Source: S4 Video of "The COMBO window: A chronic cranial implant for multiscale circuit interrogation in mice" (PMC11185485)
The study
The authors designed a 3D-printable implant that replaces a large part of the dorsal skull with a thin transparent plastic film, and test it for brain imaging, recording and behavioural filming in head-fixed mice.

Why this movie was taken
It is part of the test of two-photon imaging through the "flat" version of the window, about 10 weeks after implantation. The awake mouse is head-fixed on a running wheel and moves spontaneously; no stimulus is described. Left panel: two-photon image of the retrosplenial cortex, 200-300 µm below the brain surface. Excitatory cortical neurons express the calcium sensor GCaMP6s (shown in grey, brighter when calcium rises). Right panel: side-view camera video of the same mouse, showing face, ear, whiskers and front paws, filmed in the dark under infrared light. Recordings were made at 30 Hz for 90 s, with a field of about 525 µm per side; the clock printed above the panels runs from 60 to 89 s. No scale bar. Whether the two-photon images were motion-corrected for the movie is not stated.

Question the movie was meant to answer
How do the two-photon image and the brightness of individual neurons behave over time, and is there any relation to what the mouse is doing?

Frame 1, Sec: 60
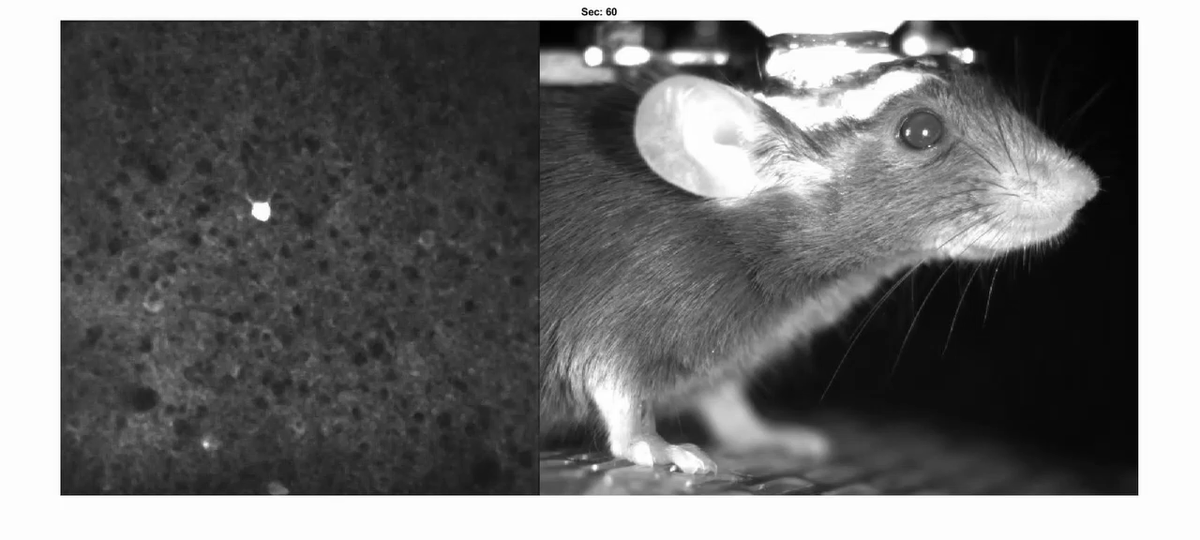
The movie pairs a patch of retrosplenial cortex with the behaviour of its owner. Excitatory neurons here exchange signals with hippocampal, thalamic, visual and motor areas, and other work links them to navigation and self-motion. When such a neuron fires, calcium enters through voltage-gated channels and binds GCaMP6s, which brightens within a few hundred milliseconds and fades over a second or more, so each flash is a smoothed report of a spike burst. The test is whether cells stay in place and in focus while the awake animal moves, since running can shift the brain under the window, and whether their flashes follow its behaviour.

At this moment most of the population looks quiet. The neuropil, a mesh of dendrites and axons, glows dimly around many dark round gaps, probably GCaMP-free nuclei and unlabelled cells; the larger gap is perhaps a vessel. A few somata show as faint rings, as expected when the sensor stays out of the nucleus. One neuron stands out, its soma filled with signal and two short processes emerging. It may be firing, or may simply be overloaded with sensor; only its time course can tell. The mouse stands with its eye open and both forepaws on the wheel, though one frame cannot show whether it is walking.

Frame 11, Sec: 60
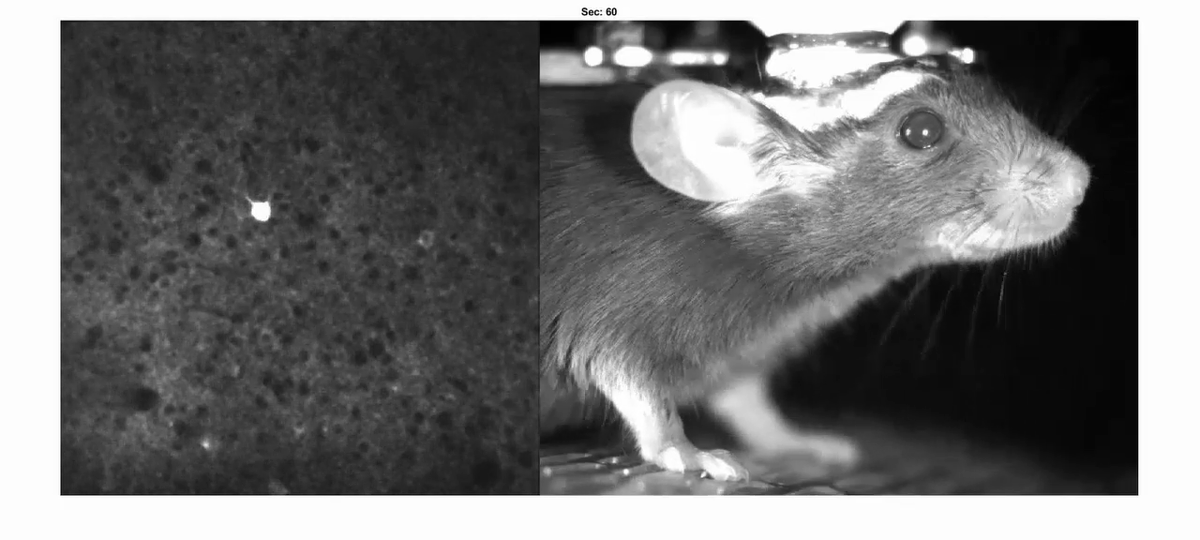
The mouse switches from stillness to a sudden whole-body movement in under a second. After holding its pose for the first few frames, it draws its nose back, bunches the whisker pad and sweeps the whiskers, probably a whisk coupled to a sniff. The trunk rocks back while both forepaws slide forward together and marks on the wheel travel with them, so the planted paws are pushing the wheel, not stepping.

The cortex beneath the window barely shifts: the brilliant neuron and the surrounding dark gaps stay in register, although motion correction could contribute. That neuron does not visibly change, but its signal looks saturated, so extra calcium might not show. One faint ring-shaped soma and a dim profile at the field's edge fade. Their dimming seems to begin before the movement, so decaying calcium or a slight change in focal plane is likelier than a response to it. With GCaMP6s being slow, any movement-related firing may not have developed yet.

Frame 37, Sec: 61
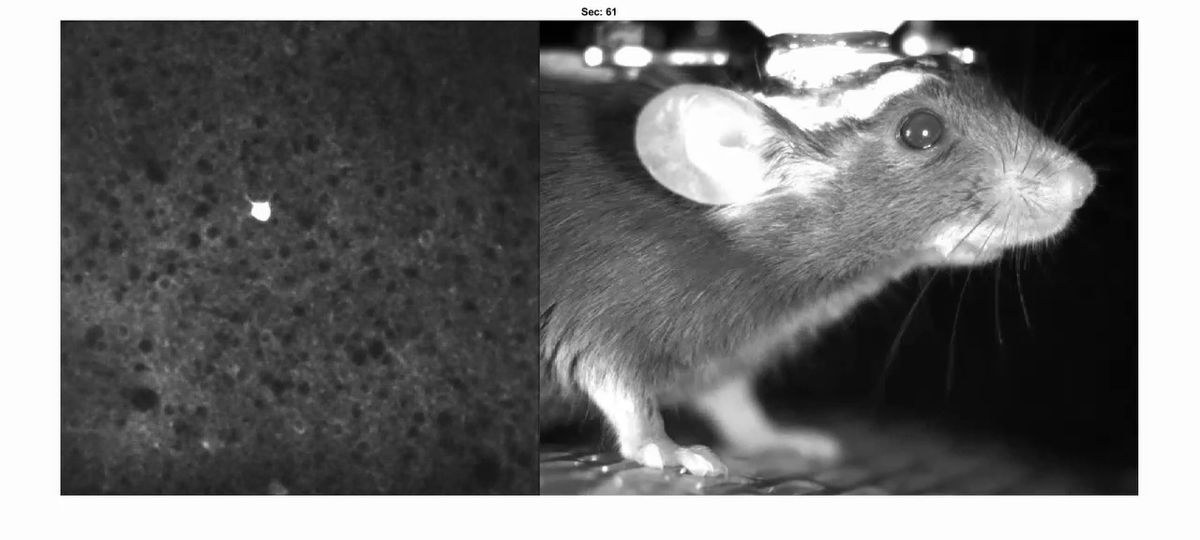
The mouse moves in short bouts. After the first push it relaxes: the nose extends, the whiskers fall back, and both planted paws are carried back under the body as the wheel rolls the other way. It holds this pose for roughly a third of a second. Then, within a frame or so, the nose retracts, the whisker pad bunches, the whiskers swing forward and the paws begin to shift forward again. Face and forelimbs have now moved together twice, which suggests a shared motor drive or arousal signal, although two bouts are few.

Most of the retrosplenial population gives no answering flash, even though the first bout should have left time for GCaMP6s to begin rising. The exception is the dim profile cut by the field's edge, which had been fading and roughly doubles within a few tenths of a second of the push before falling again. It may be a weak response, but one cut profile after one push cannot show that. The brilliant neuron still looks saturated and stays in place, as do its neighbours. The faint ring-shaped soma dims mostly while the mouse is still, which favours calcium decaying after earlier firing, though a slight focal change remains possible.

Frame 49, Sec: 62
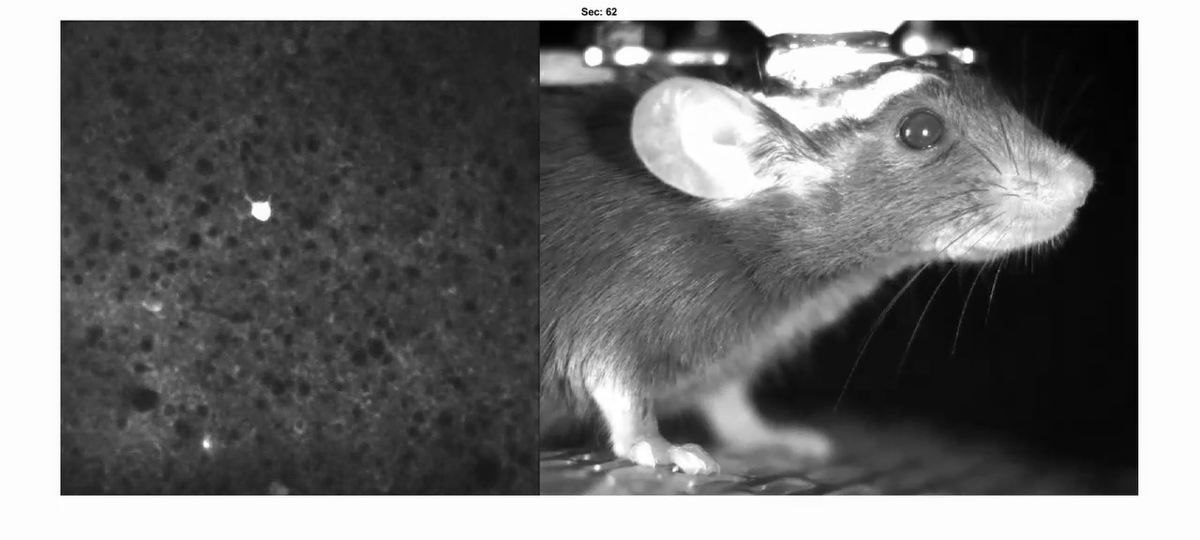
Two sites in the retrosplenial cortex now brighten, the first clear calcium rises of the movie. A small, compact profile near the field's edge, probably a small soma or a process cut across, climbs from barely visible to bright. Slightly later, a soma-sized patch to one side of the population emerges from the neuropil within a few frames. Because the surrounding dark gaps stay in register, spiking in a few cells is likelier than a focal shift.

The mouse's second push is briefer than its first: the forepaws slide forward, roll back on the wheel within a few frames and then stay almost still, while the whiskers sweep back. Both signals grow mostly during this settling, a few tenths of a second after the push. GCaMP6s lag could account for that delay, so movement, its ending or unrelated spontaneous firing all remain possible. Most neurons do not join in, which argues against a strong population-wide response.

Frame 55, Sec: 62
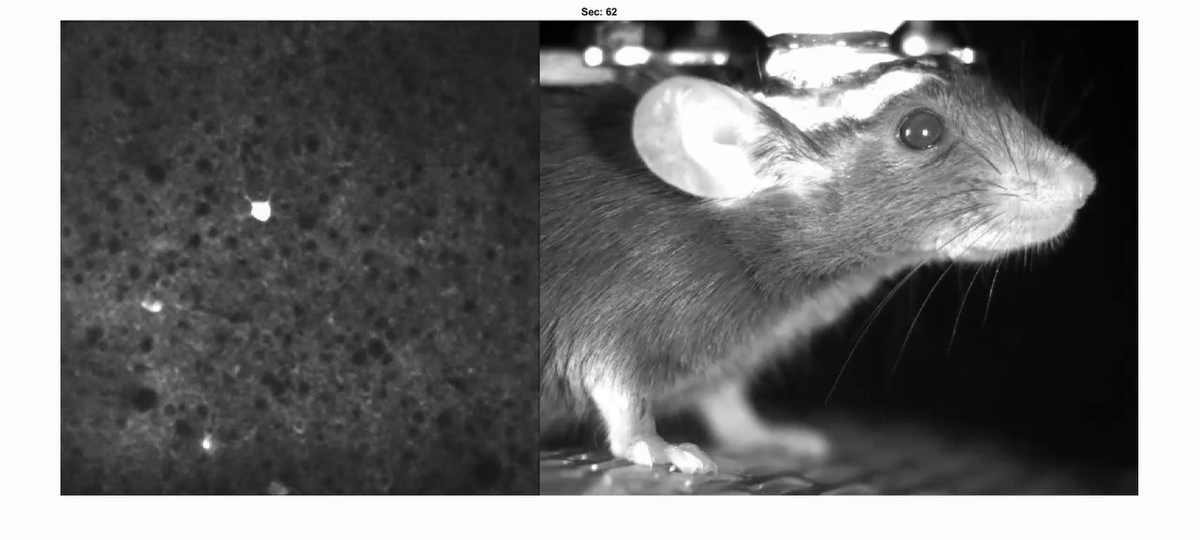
The second of the two newly active retrosplenial neurons is still accumulating calcium. Its soma-sized patch nearly doubles its signal within a quarter of a second, as expected when GCaMP6s reports a burst of spikes, or several close together, with calcium entering faster than pumps clear it. The signal is brightest on one side with a paler arc beside it, perhaps cytoplasm curving around a sensor-free nucleus. The small profile near the field's edge is also still climbing, though more slowly because it is nearer its peak. The two sites began to rise within about a tenth of a second of each other, so a shared drive is possible, although two cells on one occasion could coincide by chance.

The mouse is almost still meanwhile: its paws stay planted and only the nose and whiskers shift slightly. With the surrounding dark gaps in register, this brightening is hard to attribute to brain motion. It could be a delayed trace of firing during the last push or spontaneous activity at rest; one event cannot decide.

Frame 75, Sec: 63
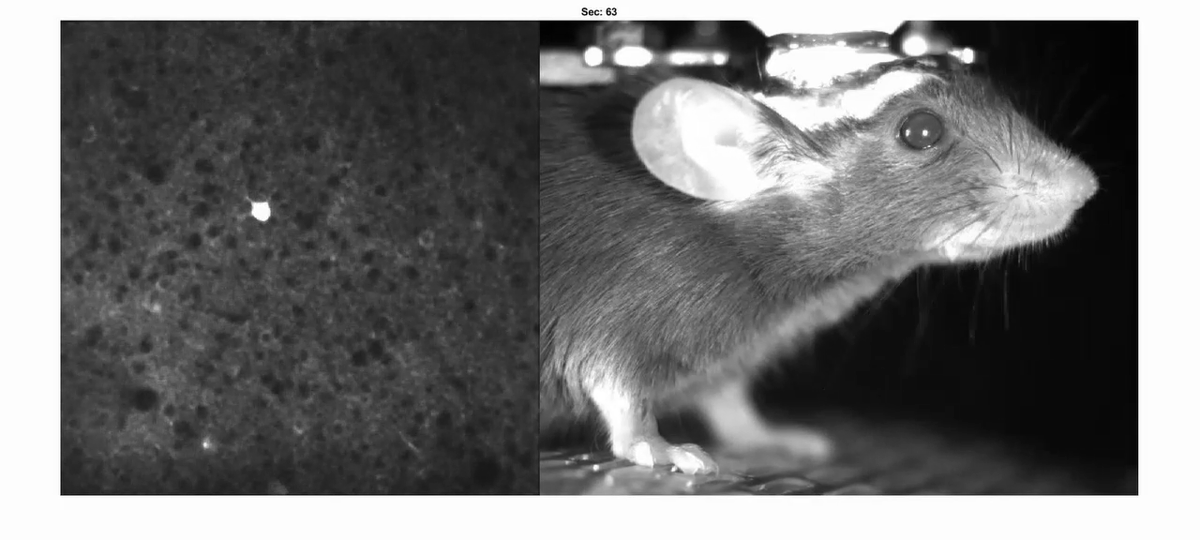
The two recently active retrosplenial sites lose their signal together while the mouse stands still. The soma-sized patch sinks almost into the neuropil and the small profile near the field's edge shrinks to a faint spot, each falling to half its peak in about two thirds of a second. That pace, and the smooth course, fit calcium being pumped out and released by GCaMP6s after a short burst, so firing that has ended explains it well. Their matched rise and fall also suggest that the two cells were driven together. A thin oblique process becomes clearer over the same frames, so a slight change in depth could add to the dimming, but nothing requires it.

The mouse holds its whiskers back until the final moments, then bunches the pad and sweeps them forward while its paws stay planted. This whisk follows the dimming, so it cannot have caused it. Facial movement has begun without a visible wheel push so far.

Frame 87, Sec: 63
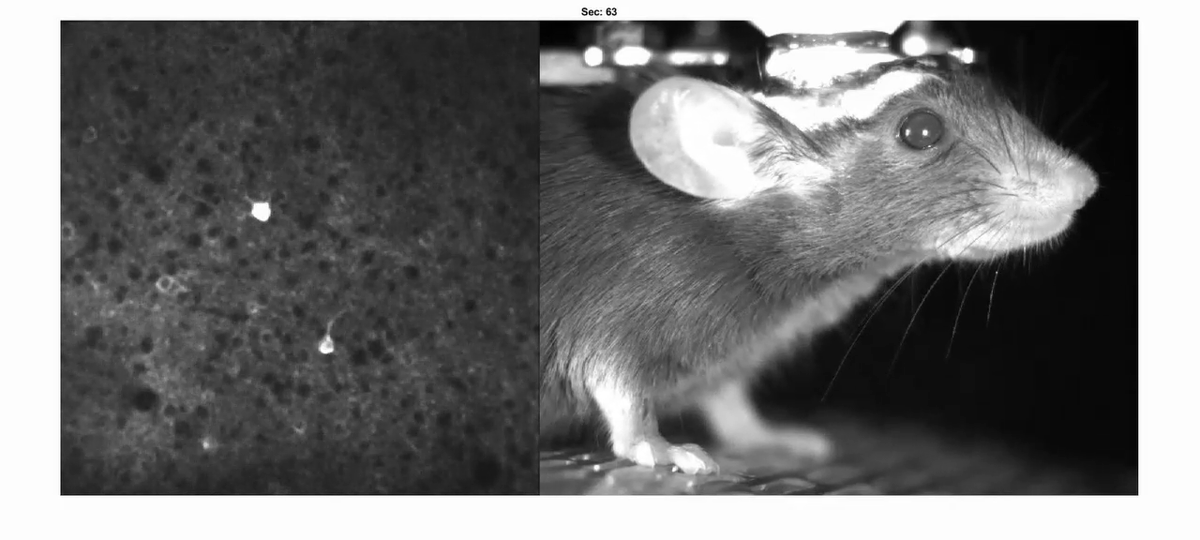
Several retrosplenial neurons gain signal together around a brief movement, the clearest many-cell change so far. A neuron previously lost in the neuropil brightens progressively over about half a second, and its soma becomes continuous with a thin, curved process, probably a dendrite. Spikes travelling back into the dendrite could load it with calcium, and the steady climb fits GCaMP6s reporting a burst. On the opposite side of the field, several ring-shaped somata become clearer, perhaps firing more weakly.

Focal change remains a competing explanation: the thin oblique process fades meanwhile, although the dark gaps keep their lateral positions. The new neuron's large rise, from nothing to one of the brightest cells in the field, is harder to explain by focus alone. The two sites that flared after the previous push do not join in, so these two pushes were accompanied by different cells.

The earlier whisk did include a push: both paws slide forward less far than before and return within a few frames, then the nose extends and the paws stay still. The neuron starts to brighten within a frame or two of the push. The image behaves like a running average over about half a second, so the true order of spikes and push cannot be resolved. Movement-linked firing is plausible, but one pairing cannot establish it.

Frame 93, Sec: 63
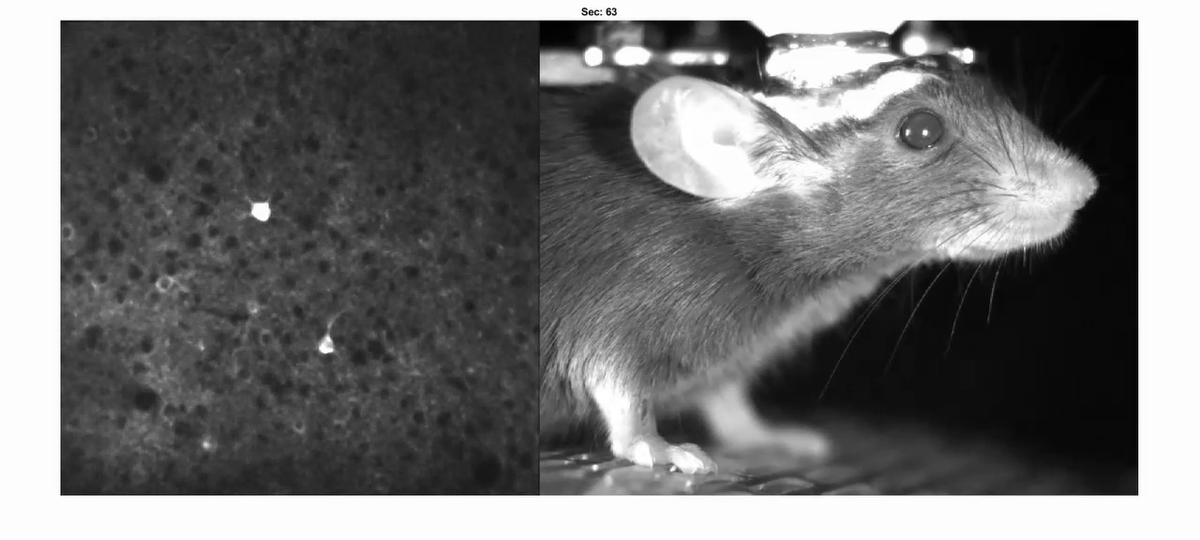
The retrosplenial neuron that has just become active holds its signal, with soma and curved dendrite still bright, while the mouse stays almost motionless. In this interval of a quarter of a second, its steep climb has given way to a plateau. That fits GCaMP6s near the peak of a transient: little calcium is being added, but the sensor releases it too slowly for a visible fall. A plateau this short cannot by itself exclude a brief jump in focus, because the displayed image averages about half a second and would stretch any sudden change; the size of the rise in one cell is the better argument for firing. The ring-shaped somata on the opposite side are also at or just past their peak.

The mouse keeps its paws planted and nose extended, with only a slight drift of the whiskers. Sustained fluorescence at rest therefore need not mean continued firing; it may be the slow trace of spikes around the last push, or spontaneous activity that happened to coincide with it.

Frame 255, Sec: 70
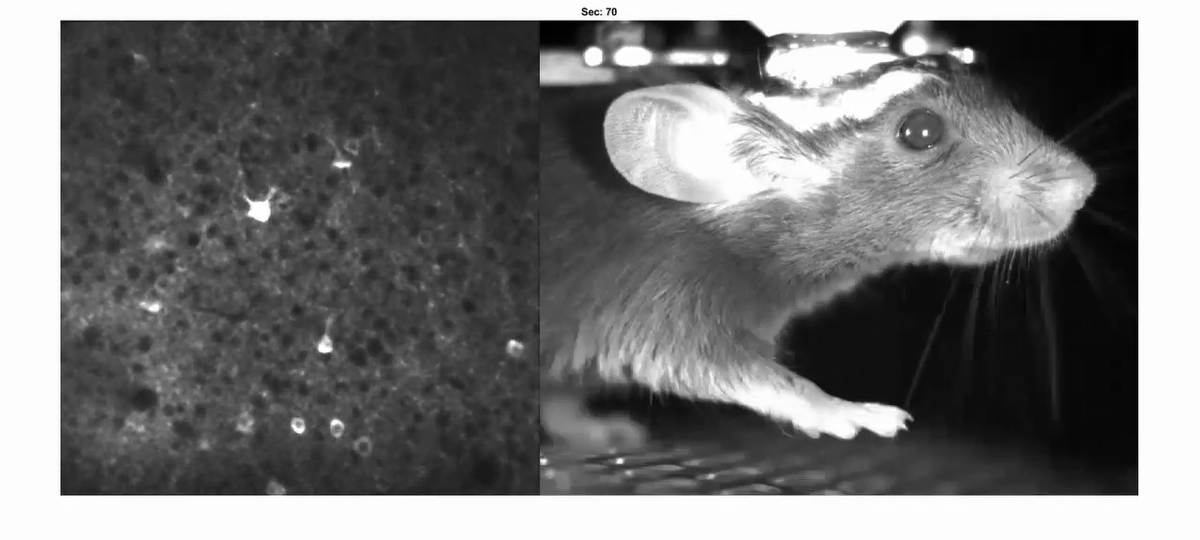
The mouse has changed from standing to walking. It takes its first step at about 66.2 s and its limbs then move almost without a break, the forelimbs alternating swing and stance, quite unlike the earlier two-paw pushes. Just before this moment both paws are briefly planted, then the far forelimb reaches forward and the near limb swings past. The whiskers come forward and the pinna is turned, probably signs of higher arousal.

Retrosplenial activity has grown with locomotion. Many more somata are bright, including ring-shaped cells clustered at one side of the field and a cell near its edge, and the whole field is about a tenth brighter. Since the large dark gap brightens too, part of that is probably out-of-focus light from active tissue above and below. Four seconds of walking came before these bright cells, so movement, self-motion or arousal signals could all have driven them. Some activity leads the walk: one ring-shaped soma flares and fades around the start, rising while the mouse still stands, and the small profile near the field's edge also starts to climb up to a second before the first step. The neuron with the curved dendrite had faded and fires a second time during the walk.

The field slides sideways by no more than about 2 µm during the steps, with or without correction, so lateral stability is good. The brilliant neuron shows more dendrites, so a small depth change or extra dendritic calcium may contribute.

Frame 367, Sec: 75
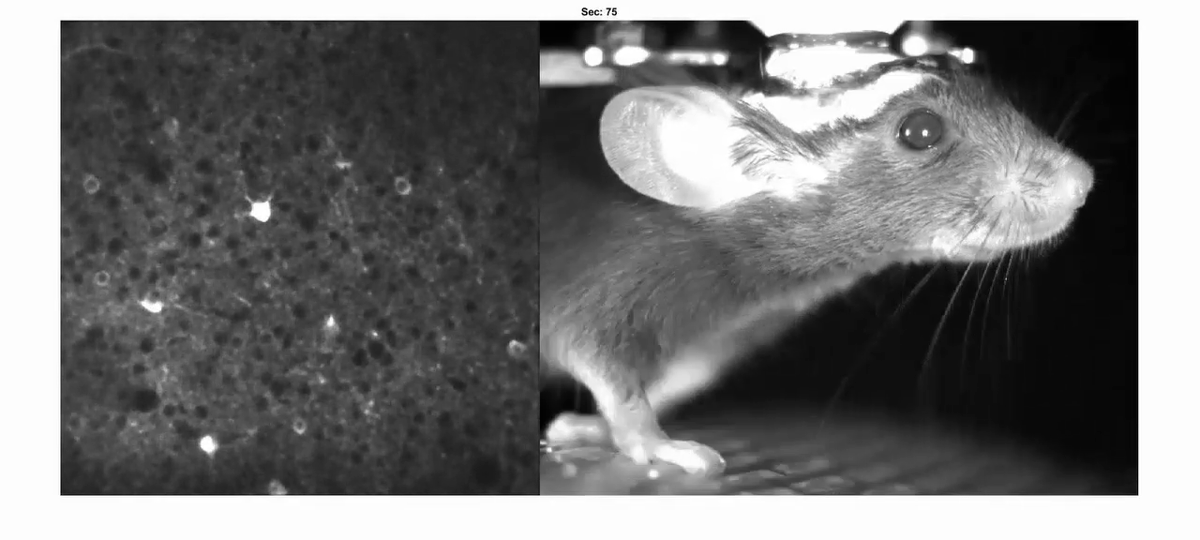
The mouse is in steady locomotion, and the active retrosplenial ensemble keeps turning over. The forelimbs alternate swing and stance, completing a stride in about 0.35 s. The brightest cells now include the two sites that flared together after the second push: the compact profile near the field's edge, which proves to be a full soma with a short process, and the patch on the other side, now joined to a long process. The patch brightens repeatedly during the walk, whereas the compact soma went dim for about three seconds of walking before returning, so walking alone does not fix when a cell fires. A further neuron with long fine dendrites has flared and is fading, several separate ring-shaped somata have appeared, and most of the earlier ring cluster has faded.

These bright cells hold their signal through the stride, as expected if GCaMP6s and averaging of the image blur any step-locked spiking. Selective turnover is compatible with running or self-motion signals, but spontaneous activity could do the same.

The curved-dendrite neuron has gone quiet, and a wedge-shaped profile beside it is bright instead. The two have been visible together, one as a faint ring and one as a bright spot, so the wedge is probably a neighbouring neuron rather than the remains of the dendrite. The brilliant neuron shows fewer dendrites, so a small depth change may still contribute. The large dark gap stays put, so lateral stability persists during running, with or without correction.

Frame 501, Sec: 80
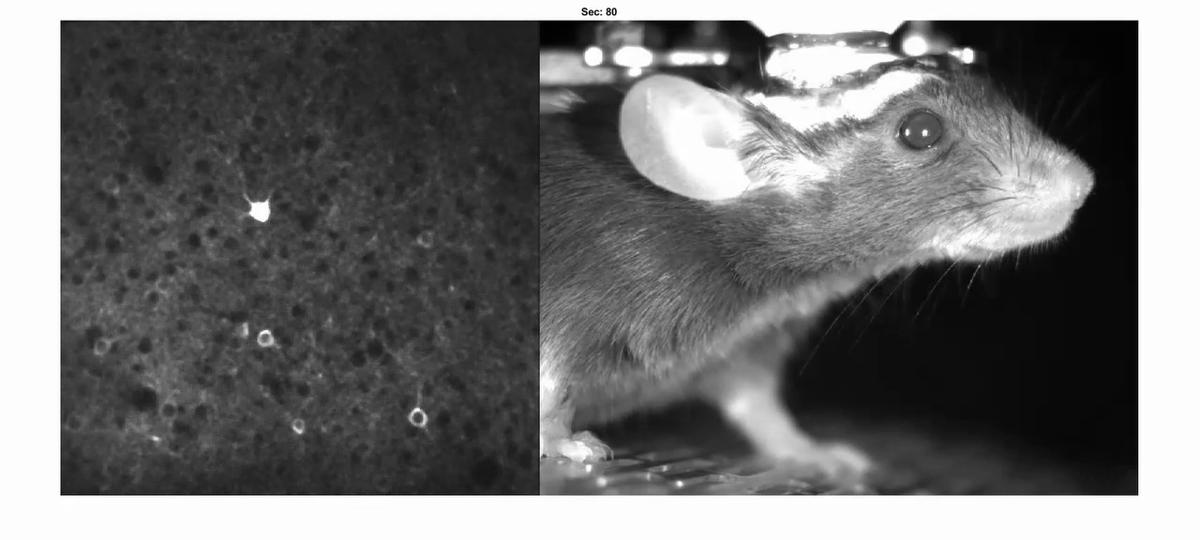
The mouse has stopped and rests with its limbs staggered, the far forelimb reaching ahead and the near paw trailing. Stepping ends at about 77 s, and after small paw adjustments the limbs are still from about 78 s, with the whiskers drawn back.

The retrosplenial population quietens more slowly than the limbs. The overall glow takes about three seconds to return to its pre-walking level, and a large soma near the edge by the dark gap, active at the end of the walk, stays bright past the stop before fading. A different set then comes on at rest. The lower ring on the far side, with a short process, starts to rise about two seconds after stepping ends, and the central ring only after two and a half. Both climb while the paws are motionless, so they report new firing at rest rather than calcium left over from the run. They could signal immobility or posture, or be spontaneous. A smaller ring seen during the walk is bright again after dimming around the stop, so it has fired anew rather than stayed on.

The brilliant neuron and large dark gap keep their places, so a large depth change is unlikely; a small one could still explain some appearances. Active cells occur in both states, but more of them, and a brighter background, accompany walking.

